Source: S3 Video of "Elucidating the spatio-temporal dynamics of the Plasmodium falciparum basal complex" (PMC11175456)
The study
The authors use live-cell and expansion microscopy to study the basal complex, the cytokinetic ring structure that the malaria parasite Plasmodium falciparum uses when one mother cell (a schizont) inside a human red blood cell divides into many daughter cells (merozoites). They ask how its proteins are arranged in space and time and how it works.

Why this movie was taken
It follows two basal complex proteins together in living schizonts of a dual-tagged line. PfCINCH-mScarlet (magenta) is the basal complex marker; PfMyoJ-mNeonGreen (green) reports a myosin, PfMyoJ. No drug is described for this movie. Left panel: merge; middle: PfCINCH only; right: PfMyoJ only. Each view is a 3D rendering of Airyscan confocal z-stacks taken every 15 min for 11 h according to the caption (the methods say 12 h); each time point plays for 0.5 s. Scale bar 1 µm. A small time label is at the top right but is hard to read at this size.

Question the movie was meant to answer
How do the distribution and brightness of PfMyoJ change over time, and how do they compare with those of PfCINCH?

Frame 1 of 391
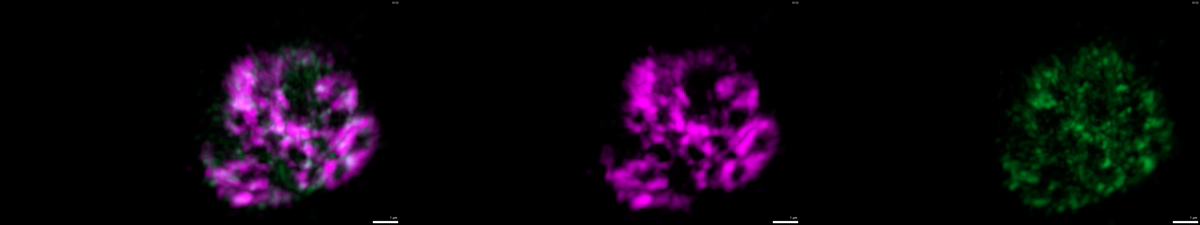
This is a malaria schizont inside a red blood cell, building many merozoites within one shared cytoplasm. From other work, each daughter forms around a nucleus as an inner membrane complex and its microtubules grow from the apical end. The basal complex rides the leading edge of that scaffold as a ring, which widens to about 1 µm and then contracts to little more than 0.1 µm as the daughter is pinched off (PMC10317984). PfCINCH, a Plasmodium-specific protein needed to form correctly sized rings (PMC6522492), marks it. PfMyoJ is a myosin that, in fixed parasites, joins only midway through segmentation, when the ring is widest (PMC10317984). In Toxoplasma, MyoJ is needed to constrict the basal end (PMC5477499), so a similar role here is plausible but not shown by this movie. The experiment asks when PfMyoJ joins the rings in a living cell and how its level compares with PfCINCH's.

The schizont has already begun segmentation: PfCINCH is concentrated in many ring-shaped structures, some open around a dark centre and others bar-like, probably rings seen edge-on. They lie close together, so neighbouring daughters are hard to separate. PfMyoJ behaves differently, appearing as weak, fine grains throughout the parasite without clear rings. The pale patches of overlap sit mostly where PfCINCH is densest and could be chance or slight early recruitment. PfCINCH rings therefore exist before PfMyoJ is clearly concentrated there; some of the faint grain may be background.

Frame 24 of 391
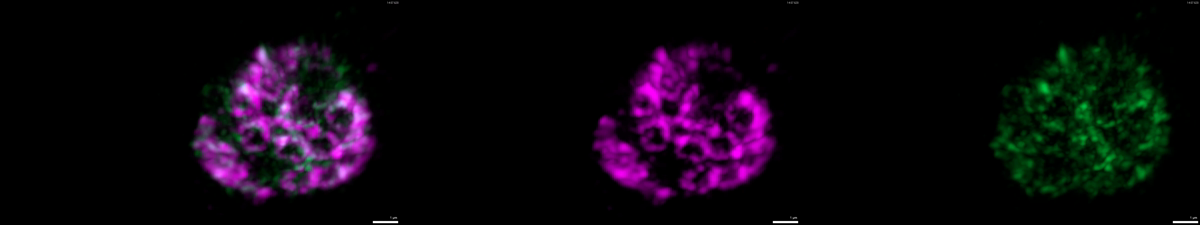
The schizont is still in the ring-bearing phase of segmentation, with PfCINCH well assembled into basal complexes and PfMyoJ not yet clearly joining them. Several daughters near the middle now present their PfCINCH rings almost face-on, as closed loops roughly 1 µm across around dark centres, while those at the periphery remain bar-like or merged. This supports the earlier reading that the bars are rings seen edge-on.

The pattern changes in two steps, which are two time points. The small clock in the frames advances about 7 minutes per time point, less than the 15 minutes in the caption, and I use the clock for times. The daughters shift too much between steps to follow one ring reliably. The rounder loops could therefore reflect reorientation of daughters or of the whole parasite as much as growth, and I see no convincing coordinated widening or constriction.

PfMyoJ stays weak and granular, with a few brighter grains and short streaks, some overlapping PfCINCH, but it does not trace the loops. PfCINCH rings thus persist without obvious PfMyoJ enrichment, suggesting that PfMyoJ, if it acts at the ring, is recruited later.

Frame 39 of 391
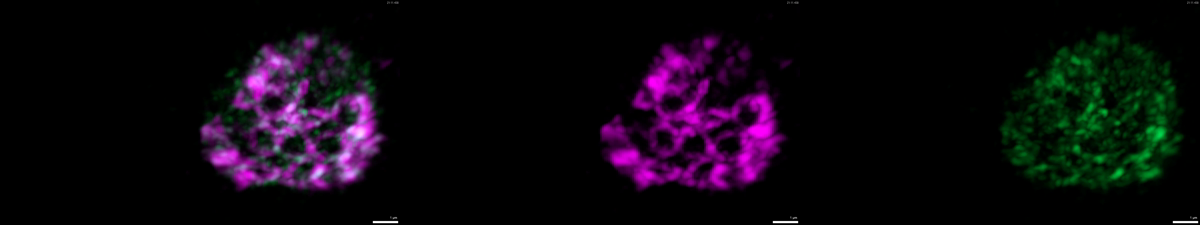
The daughters are still in the open-ring phase of segmentation. One time step, about 7 minutes, has rearranged them without any sign of the rings closing. Several PfCINCH rings in the middle of the schizont now look more evenly outlined and lie edge to edge, with dark, open centres still close to 1 µm across. This would fit basal complexes widening as each daughter's inner membrane scaffold grows, until neighbours crowd together. However, the diameters have barely changed, and the whole cluster has shifted and changed shape, so tilting or repacking of daughters could produce the same picture.

PfMyoJ is still granular across the parasite and outlines no complete ring. Its brightest grains now gather along one flank, where PfCINCH is also dense, and the two overlap there. That may be the first recruitment of PfMyoJ to basal complexes, but ring-dense regions overlap by chance most easily, and a single time point cannot separate the two.

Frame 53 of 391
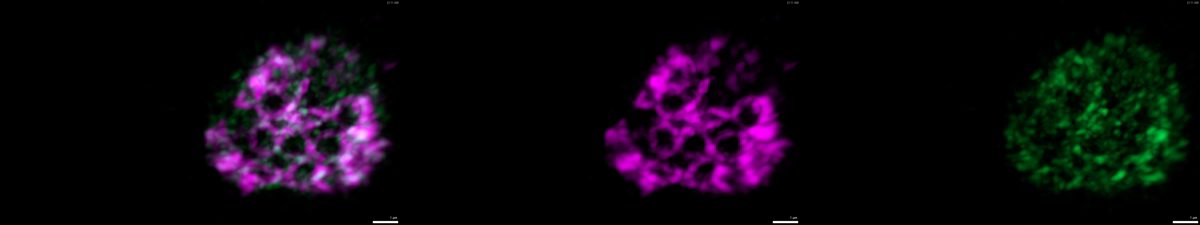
The schizont shows no new step in segmentation here. The daughters keep the same PfCINCH rings in the same arrangement, with open centres and no narrowing, and the only change is a slight drift of the whole parasite. Even the fine PfMyoJ grains hold their places relative to the rings, because this is still the same time point, so the stability says nothing about how fast the basal complexes are evolving.

PfMyoJ still does not follow the ring outlines. It overlaps PfCINCH strongly only in a few patches along the dense flank and at one short, bar-like structure nearby, while weaker grains also lie inside ring openings and in areas with little PfCINCH. That mixture fits a mostly diffuse pool or background, perhaps with the first PfMyoJ reaching some basal complexes. The flank overlap has not been confirmed by an independent later time point, so early recruitment remains a guess.

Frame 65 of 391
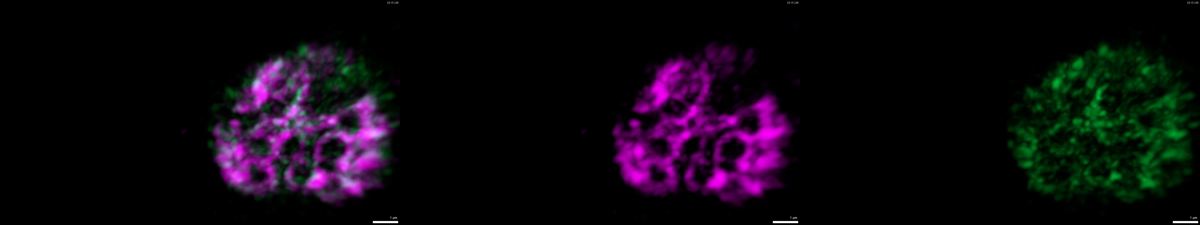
The schizont moves on by one time point, about 7 minutes, and its basal complexes remain open while the daughters repack. PfCINCH still outlines dark-centred rings, but the row of similar loops has become a less regular set. One loop beside the dense flank now looks slightly larger than its neighbours, a little over 1 µm across, and others look oval. Modest widening as the daughter scaffolds extend would fit, but the whole arrangement changed in a single step, so tilting is just as likely. Nothing indicates constriction.

PfMyoJ remains granular, and its bright grains on the flank are less distinct than before, though some overlap with PfCINCH persists there. A dip at one time point neither confirms nor rules out early recruitment at that site. A short PfMyoJ streak now lies near the middle, partly alongside and partly overlapping a PfCINCH bar. It could be PfMyoJ at an edge-on basal complex or a chance cluster of grains; the open rings nearby still lack a PfMyoJ outline.

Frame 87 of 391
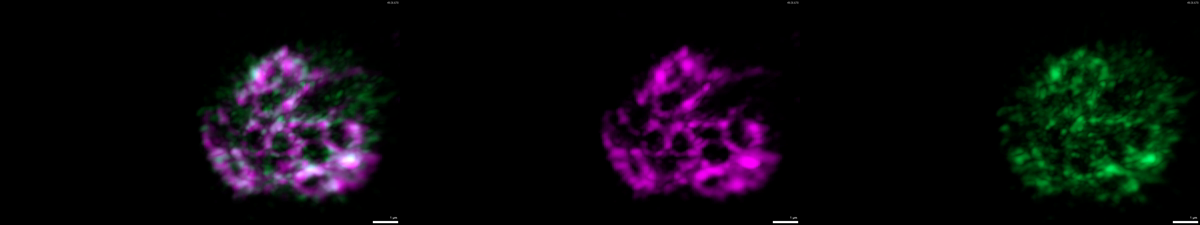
The daughters remain in the open-ring phase over three time points (about 20 minutes), while PfMyoJ begins to look more consistently associated with some basal complexes. Bright PfMyoJ patches overlap the densest PfCINCH on the flank at each of these time points, and another now coincides with the ring cluster at the opposite end of the parasite. PfMyoJ on PfCINCH-rich walls also brightens at each step, by roughly a third over the interval. Repeated overlap makes early, uneven recruitment more plausible, although both signals could simply add up where many rings are stacked in the projection.

PfMyoJ still traces no complete ring, and its overlap along one persistent PfCINCH bar changes position between time points, so any association is patchy.

PfCINCH now outlines several adjoining loops more sharply, with open centres still about 1 µm across or slightly less. Because the daughters keep shifting, this clarity probably reflects a more face-on view; there is no coordinated constriction.

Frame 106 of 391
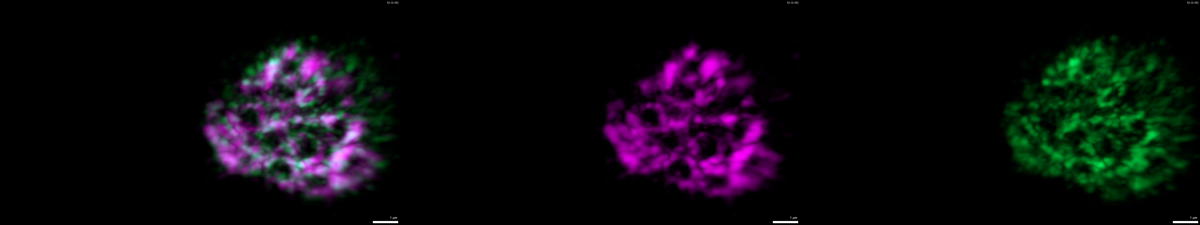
The daughters hold their arrangement for most of this interval, then repack within one time point (about 7 minutes), with their basal complexes still open, while PfMyoJ becomes more evenly spread and slightly brighter overall. PfCINCH loses the neat row of face-on loops and shows more short bars and patches, but several rounded openings remain among them, up to about 0.8 µm across. Basal complexes tilting or overlapping as the schizont shifts would explain this best; movement during the z-stack could also smear rings. Synchronous constriction is unlikely, because the openings have not shrunk to uniform small rings.

PfMyoJ no longer has its brightest patch on the dense flank, although PfCINCH there stays strong, so overlap at that site varies from one time point to the next. Instead, PfMyoJ grains link into short curved streaks, and one small hook or partial loop near the middle overlaps PfCINCH. This could be PfMyoJ at one basal complex, but it has appeared at only one time point, and most PfMyoJ still follows no ring.

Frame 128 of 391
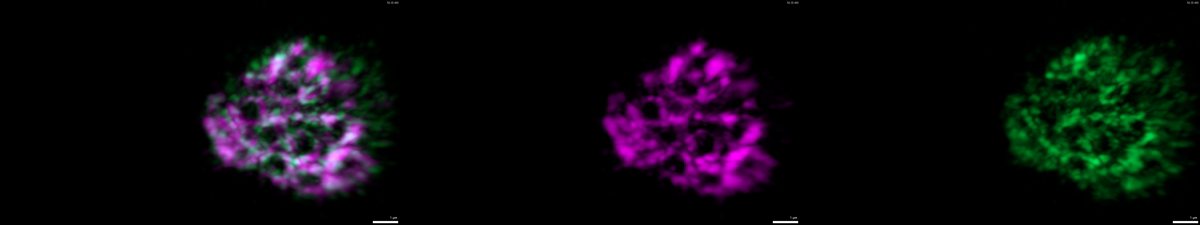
The schizont takes no new step in segmentation here. Every PfCINCH bar, patch and opening keeps its place, because this is still the same time point, and the stillness says nothing about how fast the basal complexes change.

The steady view lets the openings be sized: several daughters have rounded PfCINCH-bordered gaps, roughly 0.6–0.8 µm across, so at least these basal complexes remain open. That further argues against synchronous constriction.

PfMyoJ also holds its pattern. The hook near the middle still overlaps PfCINCH, but this is not independent confirmation. More telling, PfMyoJ is sparse inside some of the same gaps and lines part of the rim of one at the parasite's edge, with strong overlap on one side. This may be PfMyoJ starting to accumulate at individual rings, although cytoplasm squeezed between daughters would give a similar partial outline. PfMyoJ is still mostly granular and much less ring-like than PfCINCH.

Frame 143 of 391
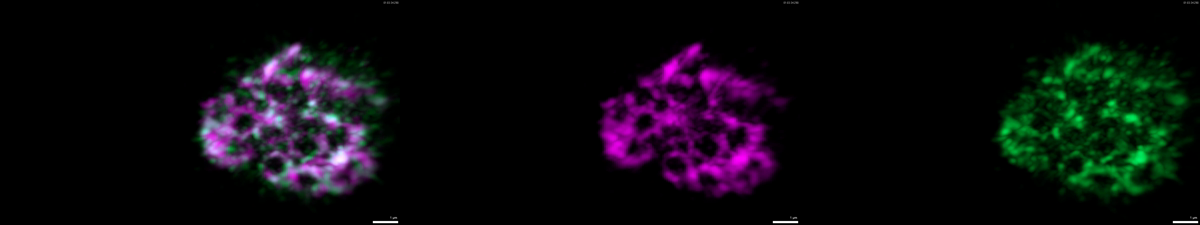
The daughters keep their basal complexes open through one more time point (about 7 minutes), while PfMyoJ gathers into fewer, brighter spots. PfCINCH again outlines a lattice of adjoining rings, with dark openings up to about 0.8 µm across, similar to those in my last note, so the less regular view before it came mainly from tilt, overlap or blur. At the parasite's edge, a straight PfCINCH bar probably represents one or more rings seen edge-on.

PfMyoJ spots now sit largely on PfCINCH-rich walls where neighbouring rings meet, and a strong overlap has returned on the dense flank. The middle hook has not persisted, so it was weak evidence for a ring. PfMyoJ is also sparse inside one open ring near the edge and lines part of its rim, as before. Recurrence at a second time point makes uneven loading of PfMyoJ onto basal complexes more plausible, although cytoplasm squeezed between daughters could still produce this pattern.

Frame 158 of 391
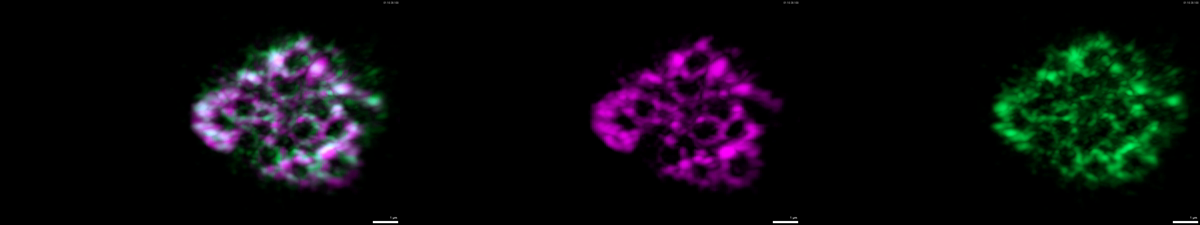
PfMyoJ takes a clearer step toward the basal complexes within one time point (about 7 minutes), while the daughters keep their rings open. Its scattered spots give way to a linked network of short curved streaks that largely follows PfCINCH-rich ring walls. Overlap is strongest in the lobe at one end of the schizont and along the dense flank. Because the match now extends over several separate rings, patchy recruitment of PfMyoJ to basal complexes is more plausible than chance alignment.

The association is still incomplete. PfMyoJ also sits inside the opening of one edge ring, and in the notch beside the lobe it curves around dark gaps where PfCINCH is weak. Some of it is therefore probably in cytoplasm between daughters, or in basal complexes with little PfCINCH.

PfCINCH shows a face-on ring near where the straight bar lay, which fits an edge-on ring tilting, although the step is too large to prove identity. Openings remain about 0.6–0.8 µm across, so constriction is not evident.

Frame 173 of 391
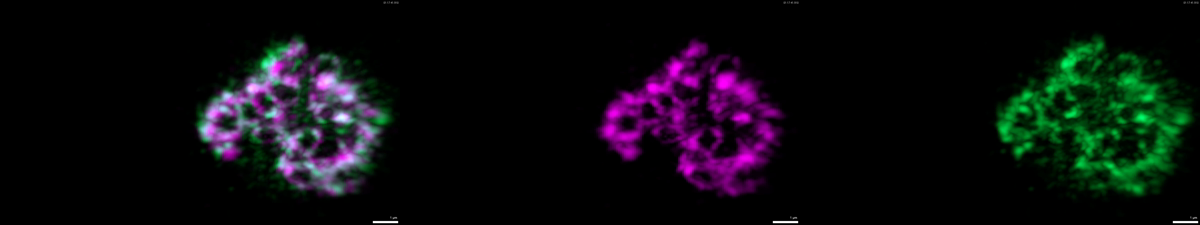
The daughters repack in a single step of about 7 minutes, and PfMyoJ stays associated with the PfCINCH-rich walls in the new arrangement. Because the overlap survives such a large reshuffle, it strengthens the case that PfMyoJ is being recruited to basal complexes. The clearest example is the lobe, where PfMyoJ now lines much of a PfCINCH ring around a dark centre. It also borders part of a smaller ring near the middle.

PfMyoJ looks more continuous across the opposite half of the schizont, but that half is also crowded with PfCINCH and its signals are smeared, so stacked or moving rings may inflate the overlap. Some PfMyoJ remains off the rings, including faint grains in a PfCINCH-poor cleft between two groups of daughters.

A dark gap nearly 1 µm across has opened beside the small ring. Its uneven PfCINCH border suggests a space framed by several daughters as readily as one widened basal complex. Other openings vary in size, so coordinated constriction is still not evident.

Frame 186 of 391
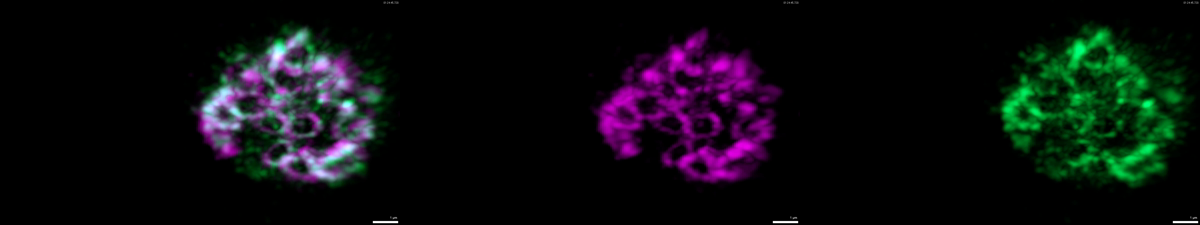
The schizont repacks again within one time point (about 7 minutes) and then holds still. PfMyoJ now gives its clearest ring outlines so far. At the top of the parasite, PfMyoJ curves around most of a dark-centred PfCINCH ring, with its brightest patch on one side, and it still encircles the opening in the lobe. It also fills bars that match PfCINCH along the lower edge, probably basal complexes seen edge-on. Recruitment to at least some basal complexes is therefore more convincing than before.

Loading remains uneven. The sharp, face-on PfCINCH ring near the middle, about 1 µm across, carries only thin, broken PfMyoJ, so a well-formed ring need not hold much of it. Daughters may recruit PfMyoJ at different times, although depth and tilt could also alter its apparent level.

The cleft and the large gap from my last note are no longer evident, which favours spaces between shifting daughters over a widened ring. Basal complexes remain open, without coordinated constriction.

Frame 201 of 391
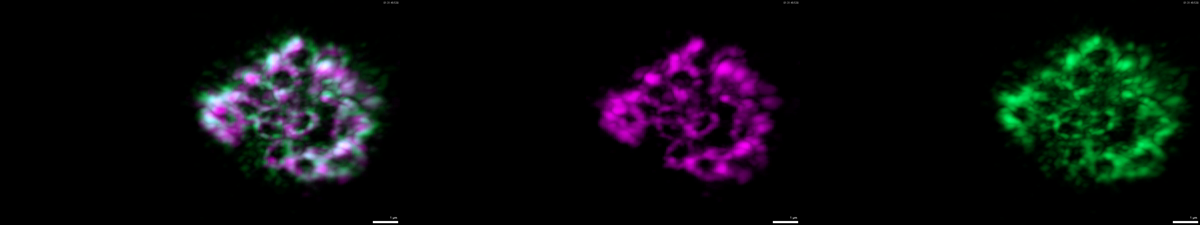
PfMyoJ now outlines more of the basal complexes, after one further repacking of the daughters (about 7 minutes) and then no change. Along the lower edge, the bars I read as edge-on rings now include dark-centred PfCINCH loops, and PfMyoJ borders the same openings, which supports that reading. Near the middle, PfMyoJ also traces much of a small ring, roughly 0.8 µm across, whose PfCINCH is thin and broken. The neighbouring PfCINCH ring has the opposite balance, with PfMyoJ still sparse. The two proteins therefore share rings without matching in amount, as expected if PfMyoJ loads separately from PfCINCH and at different times in each daughter, though tilt and depth could contribute.

In the lobe, PfMyoJ is now strongest on the outer side of the ring while PfCINCH dominates the inner wall, so its earlier encircling pattern has not held. A broad gap has reopened beside the middle ring, bordered by several structures and probably a space between daughters. Basal complexes remain open, without coordinated constriction.

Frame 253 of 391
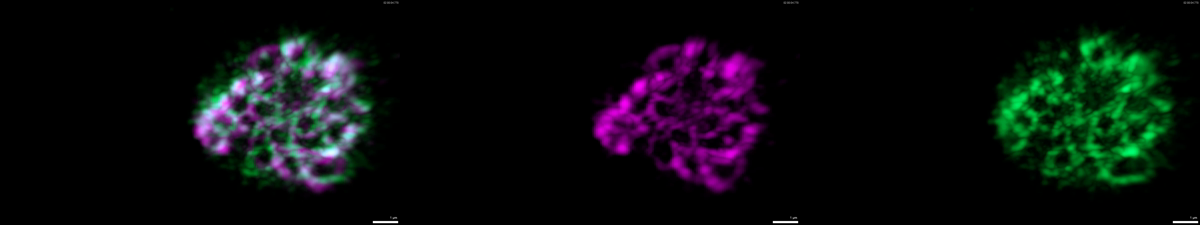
PfMyoJ spreads onto more of the basal complexes over four time points (about half an hour), while the daughters keep their rings open. PfMyoJ alone now shows recognisable outlines at several rings around the schizont, including the top, the lower edge and the side opposite the lobe, whereas earlier most of it followed no ring. Total PfMyoJ signal reaches about two and a half times its starting level midway through, then levels off, and its match to PfCINCH loosens slightly at the last step. On the flank above the lobe, one PfCINCH-rich spot gains PfMyoJ overlap over the first three time points, then looks PfCINCH-dominated again. If it is the same structure, loading there is variable or sensitive to tilt.

The two proteins still do not match in amount. A PfCINCH loop newly visible beside the top carries little PfMyoJ, while a ring low on the lobe side is traced more strongly by PfMyoJ than by PfCINCH.

The broad gap beside the middle ring has given way to a lattice of rings, supporting a space between daughters. Openings remain mostly about 0.5–0.7 µm, with one elongated ring larger, so PfMyoJ association precedes any visible constriction. That order agrees with recruitment at the widest stage in fixed parasites (PMC10317984).

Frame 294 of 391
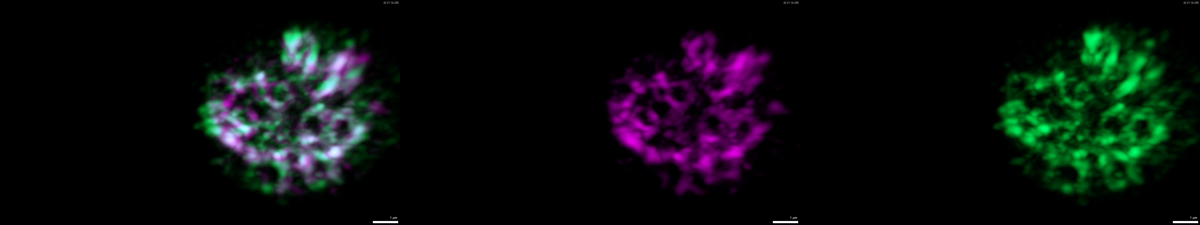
PfMyoJ holds its level on the basal complexes over three time points (about 20 minutes) while PfCINCH dims by under a tenth, and the balance at some rings tips toward PfMyoJ. At the second of these, PfMyoJ alone outlines several adjoining loops in the lobe, where PfCINCH had dominated earlier. The structure at the top of the schizont, which now projects outward, also ends up richer in PfMyoJ than in PfCINCH, and a loop on the lower edge is bordered by PfMyoJ with only faint PfCINCH. Total PfMyoJ is no higher than its earlier peak, so loading onto rings seems close to complete overall, with differences between rings from their own timing, tilt or depth. PfCINCH bleaching could add to the shift.

PfMyoJ repeatedly sits outside PfCINCH along the lobe's edge. In Toxoplasma, MyoJ occupies the lower, more basal part of the complex (PMC9360017), so this might reflect different positions within the ring, but movement between channels could also separate them.

The daughters repack at each step, and a region poor in PfCINCH begins to open near the middle. The large PfCINCH loop beside the top is lost from view. Smaller openings, about 0.5 µm, now lie near its former place, but I cannot link them to it, and other rings remain wider, so constriction is still unproven.

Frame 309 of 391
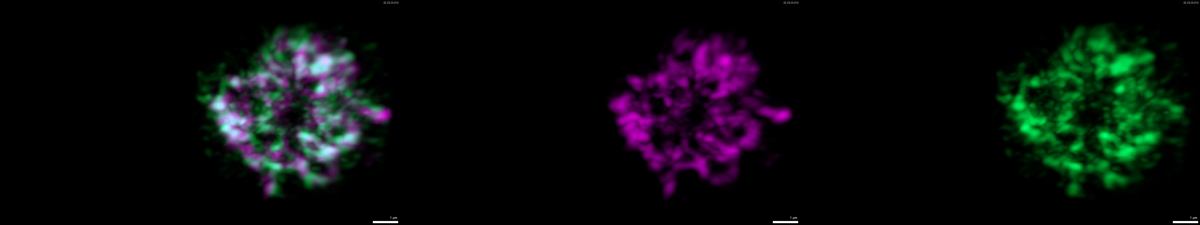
The daughters hold still for most of this interval, then repack in one step of about 7 minutes, and PfMyoJ follows the PfCINCH-rich structures into the new arrangement. It overlaps PfCINCH strongly in several separate places around the schizont's rim, as expected if much of it is now bound at basal complexes.

The balance between the two proteins remains uneven. The projecting, PfMyoJ-rich top structure is no longer distinct, and PfCINCH is prominent in that region, so the tip toward PfMyoJ there may have reflected tilt or depth. A PfCINCH bar now juts from one side with comparatively little PfMyoJ, perhaps an edge-on ring on a displaced daughter.

Ring structures now clearly surround a central region poor in both proteins, probably a space between daughters or residual cytoplasm. Many loops are less clear, but one on the rim, bordered by both proteins, stays open at about 0.6 µm. Narrow slits nearby could be tilted rings, so coordinated constriction remains unproven.

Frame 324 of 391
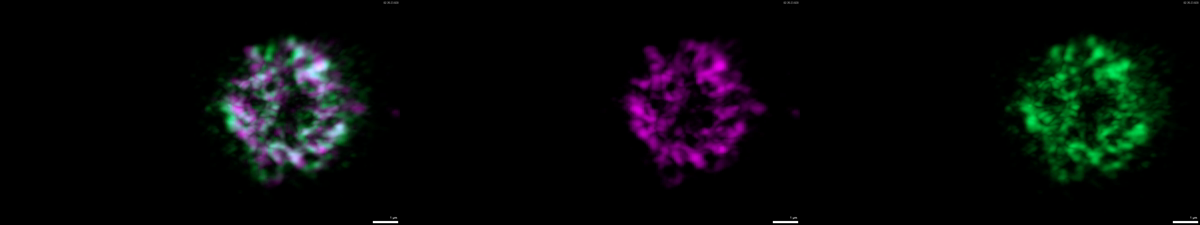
The daughters draw into a tighter crown in one step of about 7 minutes, after holding still, and their basal complexes look smaller and more closely packed. The PfCINCH cluster shrinks from about 7 µm to about 5.6 µm across. The rim loops give way to short bars and small openings, nearly all 0.45 µm or less, where openings above 0.6 µm were common before. This could be the first sign of rings narrowing and pulling inward around shared cytoplasm, but a change in tilt or depth could also shrink the outline, and no single ring can be followed through the step.

The central region poor in PfCINCH persists and is better defined, slightly over 1 µm across. That favours a shared space or residual cytoplasm with daughters arranged around it over a chance gap.

PfMyoJ remains strongly overlapped with PfCINCH in several rim patches, so the association survives the reshuffle. The total visible signal of both proteins falls together by about a quarter, while their brightness within the rings barely changes. That points to the compaction itself, with more rings stacked or out of view, rather than selective loss of either protein. Fine PfMyoJ grains also lie in the central region and outside PfCINCH, so part of it is still off the rings. The jutting PfCINCH bar is shorter, with a faint speck beyond it, perhaps a fragment.

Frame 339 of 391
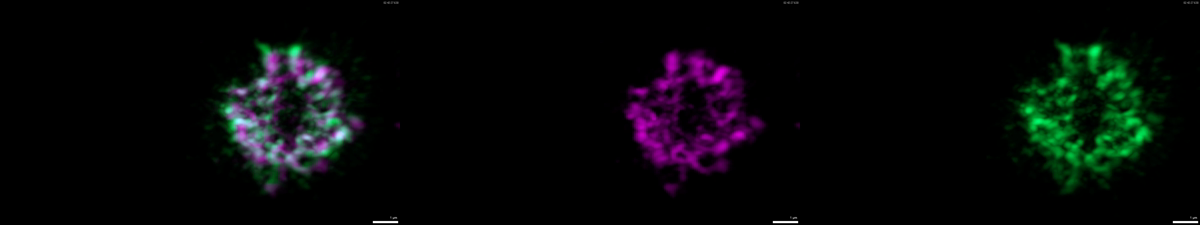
The daughters keep their compact crown for a second independent time point, with small basal complexes. This makes ring narrowing somewhat more plausible than a passing tilt. After holding still, the crown rearranges in one step of about 7 minutes. PfCINCH becomes a tighter garland of beads, short bars and small loops, mostly about 0.3–0.5 µm, although no single ring can be followed through the change. The central space persists and is clearer, now more than 1 µm wide and longer than that, as expected if daughters surround shared residual cytoplasm. The cluster itself does not shrink much further.

PfMyoJ now also forms a finer mesh through the crown, with less haze at its edge. The broad bright overlap patches break into adjacent PfMyoJ and PfCINCH spots. At the top, two PfMyoJ caps sit just beyond PfCINCH bars. This fits the idea that the proteins occupy different zones of the complex, but around the crown as a whole both lie at the same distance from its centre, daughter orientation is unknown, and movement between channels could separate them.

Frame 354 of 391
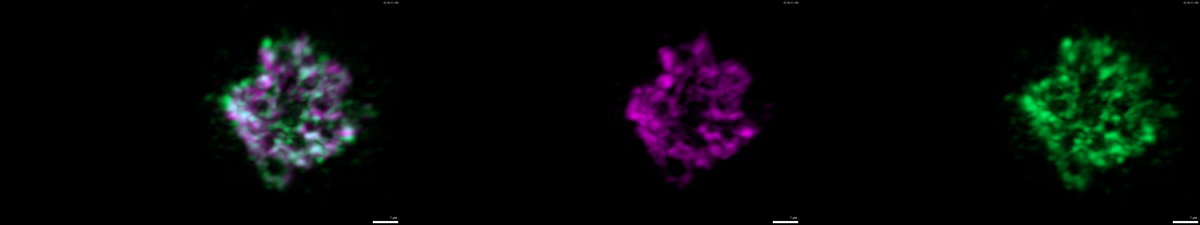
The daughters stay in their compact cluster through one more step of about 7 minutes, after holding still, but the crown is less distinct. PfCINCH changes from a garland of beads and small loops to a more continuous mesh. Most openings in it are small, around 0.3 µm, as at the two previous time points, which keeps ring narrowing plausible. A rounded loop of about 0.6 µm juts from the lower edge, so at least one basal complex still looks open and narrowing, if real, is not uniform. Blur or tilt could hide or exaggerate narrow rings.

PfMyoJ keeps its overlap with PfCINCH, borders much of the new lower loop and is strongest on one flank, so the association survives again. The paired PfMyoJ caps at the top have not held; only one PfMyoJ-rich spot remains there, which weakens the idea of separate zones. The central space is narrower and less distinct, with PfMyoJ grains but little PfCINCH, perhaps residual cytoplasm seen from a new angle.

